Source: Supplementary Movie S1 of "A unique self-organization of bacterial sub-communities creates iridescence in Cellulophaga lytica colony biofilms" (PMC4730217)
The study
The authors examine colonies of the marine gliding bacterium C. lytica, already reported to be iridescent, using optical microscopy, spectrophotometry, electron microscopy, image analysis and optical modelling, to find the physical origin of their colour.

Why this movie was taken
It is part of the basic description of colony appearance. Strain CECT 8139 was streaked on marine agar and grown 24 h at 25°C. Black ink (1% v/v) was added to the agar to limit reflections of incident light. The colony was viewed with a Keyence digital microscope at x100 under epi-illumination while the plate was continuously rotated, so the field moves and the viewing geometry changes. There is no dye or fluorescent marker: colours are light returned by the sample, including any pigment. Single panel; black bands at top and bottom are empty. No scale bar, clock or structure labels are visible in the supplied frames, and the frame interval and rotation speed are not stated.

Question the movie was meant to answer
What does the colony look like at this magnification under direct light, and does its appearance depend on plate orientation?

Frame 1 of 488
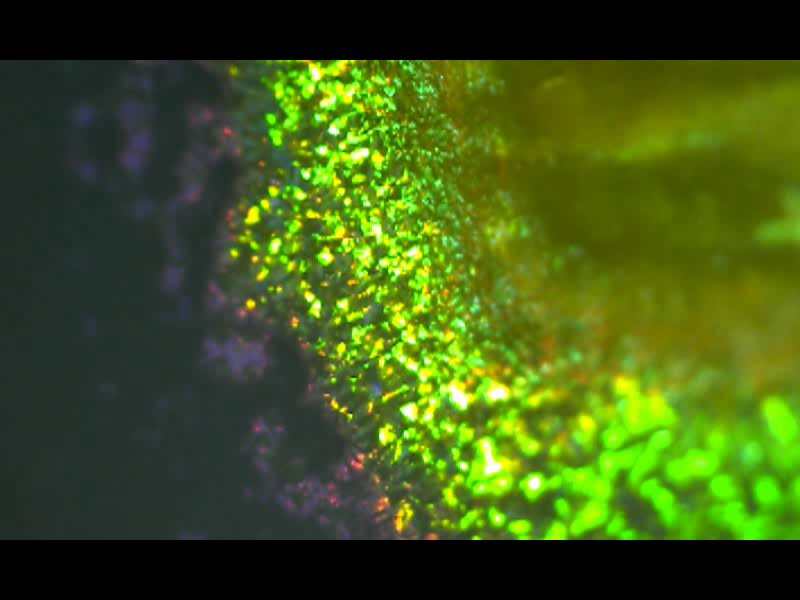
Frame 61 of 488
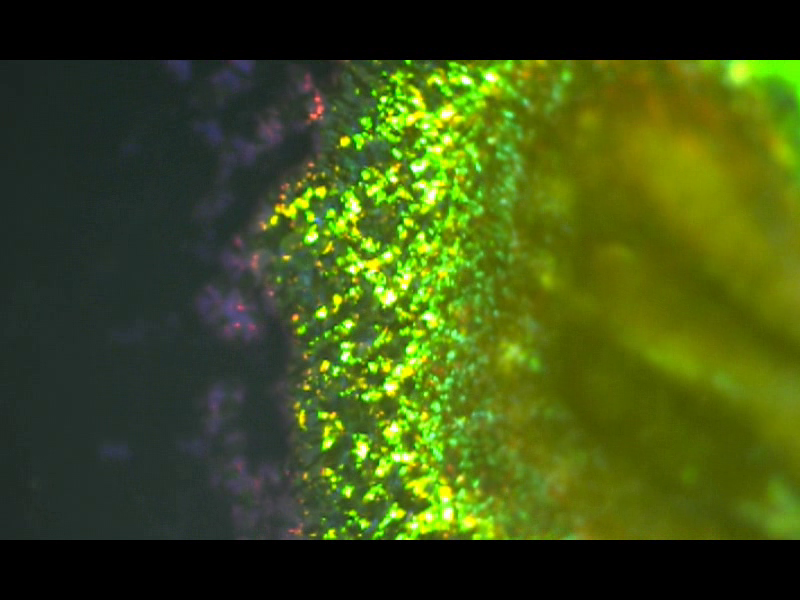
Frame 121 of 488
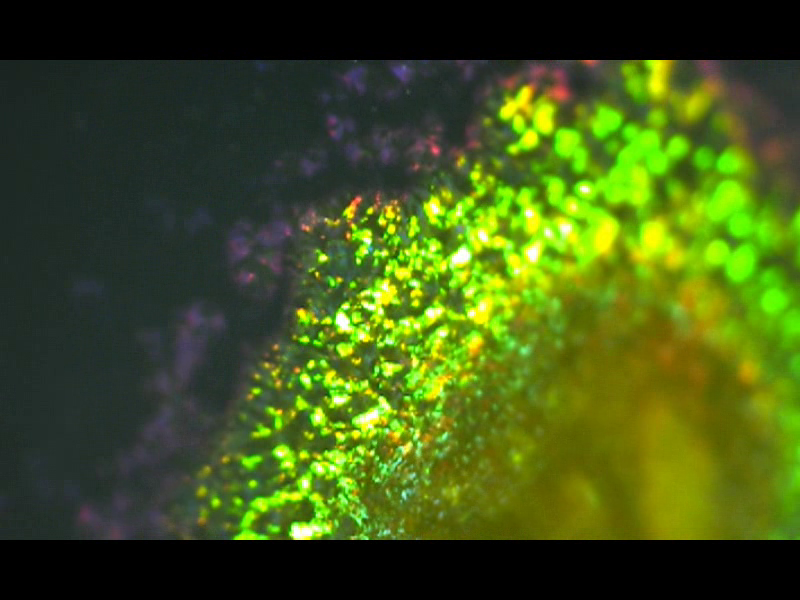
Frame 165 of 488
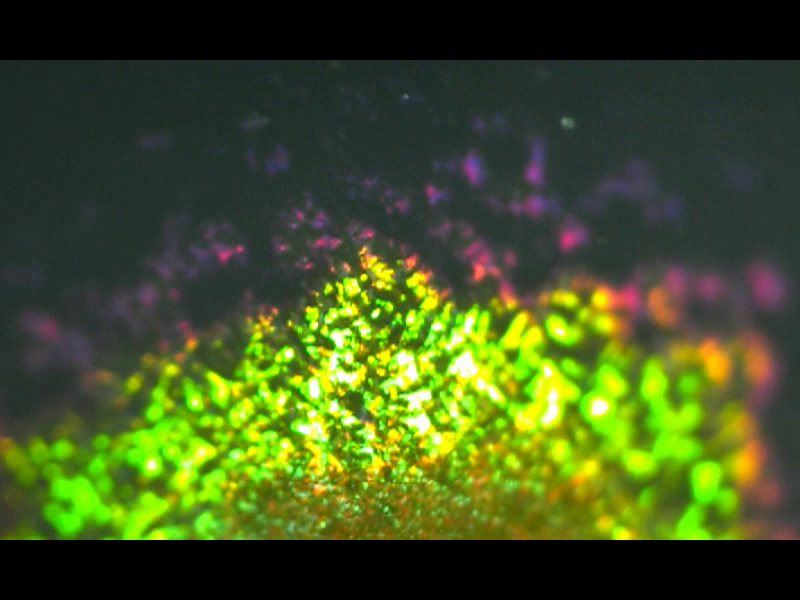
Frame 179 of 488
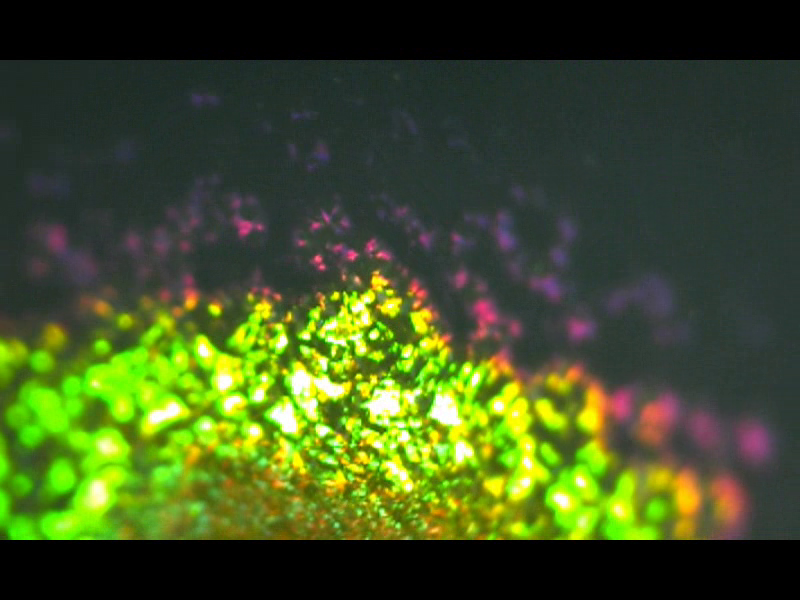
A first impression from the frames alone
Inward hue order passes through non-spectral magenta, as if a second blue component underlies the outposts. Seen: inward, hue runs violet, magenta, red, orange, yellow, green, blue-green. This is continuous around the colour circle but not a single spectral series, because magenta needs both ends of the spectrum. An earlier measurement recorded in the notes has red rising about 2.5-fold in one outpost while blue hardly changes. Inference, two alternatives: (a) the reflected band shortens inward, with outposts reflecting partly beyond visible red plus a higher-order blue; (b) the blue is ordinary scattering from a thin cell layer over black ink, nearly independent of orientation, with one structural red band added. Constant blue favours (b). In that case outpost violet is not itself iridescence, and the apparent violet-to-pink shift is an added red reflection, not a moving peak.

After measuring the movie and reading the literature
Magenta colony rim: red and blue flash together
In one rotating colony of a shimmering marine bacterium, most outlying cell clusters brighten in red and blue at the same viewing directions, so their violet-magenta colour is not a fixed blue haze with red added; two reflection bands of one cell lattice is the likeliest, but untested, cause.

What decides this, spectra of single rim outposts, does not exist here, so the cause below is inferred.

Around this Cellulophaga lytica colony, small outlying clusters of cells look violet, then magenta, before the red, orange and yellow-green margin. Magenta is not a spectral colour. The first reader asked whether a second blue component lies beneath, and favoured a constant blue haze with one red band added.

The hue order is real from the outposts to yellow-green: 249 degrees farthest out, 303-328 (magenta), 357 (red), 34 (orange), 85-93 inside, on a registered rotation. The blue-green inner fringe is seen by eye only; blue is clipped in places.

The claim that blue hardly changes fails. In 27 of 34 outpost regions blue at least doubles with rotation after background correction; red does in 34 and green in 8. In 19 regions seen at all angles, blue follows its own outpost's red (0.91) better than another's (0.42). B/R rises outward (Spearman 0.83). Against this, 7 of 34 gain less than 2-fold in blue, 8 have a normalised correlation below 0.5, and outposts were picked partly by their blue, which favours the result. A weak floor could be ordinary scattering.

A second marine-agar movie, S4, gives another geometry. With changing incidence one rim goes from blue to magenta to red excess, blue nearly vanishing, while interior speckles, chosen by early warm colour, go from yellow to green. Two bands shifting together would explain both; one peak would have to move in opposite directions. Magenta is a trace in S2 and nearly absent in S3 and S5.

The source measured bands near 360, 540 and 880 nm and models Bragg reflection. Stretching the 540 and 360 nm bands together by 0-30% gives green, orange, red, magenta, violet and blue in the order seen; the 540 band alone gives no magenta. Bands were read by eye, and mixed red and blue domains are not excluded. A later study's wider cells in red regions (428 against 310 nm) agree in direction, but the ratio of 1.38 exceeds the 1.15 my model needs for red.

The paper already reports red and violet edges and lists magenta. Figure 4 and Datasets S3-S6 were not opened. What is left as new is the joint flashing and an untested proposal that the near-ultraviolet band shifts into view: a modest new case of a known kind.

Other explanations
(b) Blue scattering nearly independent of orientation plus one red band (the first reader's choice): about 10% as the main source. For: a weak floor at all angles (R 1.4, G 0.75, B 1.5), and 7 of 34 outposts with blue gains under 2-fold. Against: 27 of 34 gain more, at their own red azimuth; blue falls at the S4 rim. It may stand as a minor floor or locally near the edge.

(c) Separate red- and blue-reflecting domains or two unrelated periods inside one outpost: about 12%. For: also gives joint flashes; outposts are not resolved into domains. Against: it does not by itself give the ordered outward B/R or the S4 exchange. Not tested.

(d) One moving blue-to-red peak: under 3%. Against: R and B rise together with G flat; the interior shifts the other way.

(e) Red leaking into blue, colour matrix or chroma compression: about 5%. For: B is clipped in places. Against: B/R is 1.4-2.0 in the four farthest regions and 0.17 in the nearest.

(f) Thin-film colours with thickness growing inward: about 5%. For: magenta is usual there. Against: film order with thickness is the reverse (established knowledge); not measured.

(g) Exposure or background change with rotation: unlikely as sole cause; normalised B still rises 3.4-fold while G rises 1.3-fold, though selection favours this contrast.

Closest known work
Nearest paper opened, apart from the source: PMC10425352 (2023, passages). C. lytica biofilms with blue, green and a narrow red outer band; cell widths 310 nm (green) and 428 nm (red). Same: longer spacing toward the rim. Different: strain DSM 7489, fixed sections; no magenta or second band in the passages read; ratio 1.38 is larger than my model needs.

PMC4730217 (source, opened): same rim colours and multi-band spectra, not linked.

PMC3531331 (2012, opened in passages): red and blue-violet edges; main peaks conserved but displaced between colour profiles (500 instead of 530 nm on LN).

PMC7276552 (2020, opened in passages): Flavobacterium IR1 lattice optics; growing edge red-shifted but left out.

PMC13714409 (abstract only): hummingbird magenta from red plus a secondary blue peak; same colour logic, other structure.

PMC12376047 (abstract only): coculture, not about this.

Left as new: the measurement that blue flashes with red in 27 of 34 outposts, and the untested proposal that rim violet-magenta is the near-ultraviolet band shifted into view.

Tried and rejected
A rigid rotation chain closed at 332 deg because the camera is tilted; replaced by a rectified model. Single-axis stretch left residual error. A first S4 rim mask was cut at a row limit with a poor background; replaced by column profiles. The 445 nm shoulder as the blue source fails: it gives red to orange at the rim and no violet. Scripts failed at checks. No frames are duplicated. The first reader's 2.5-fold red rise was not re-measured as such. Not run: an outpost mask chosen without blue, an S4 interior mask not chosen by early colour, rotation traces in S2.

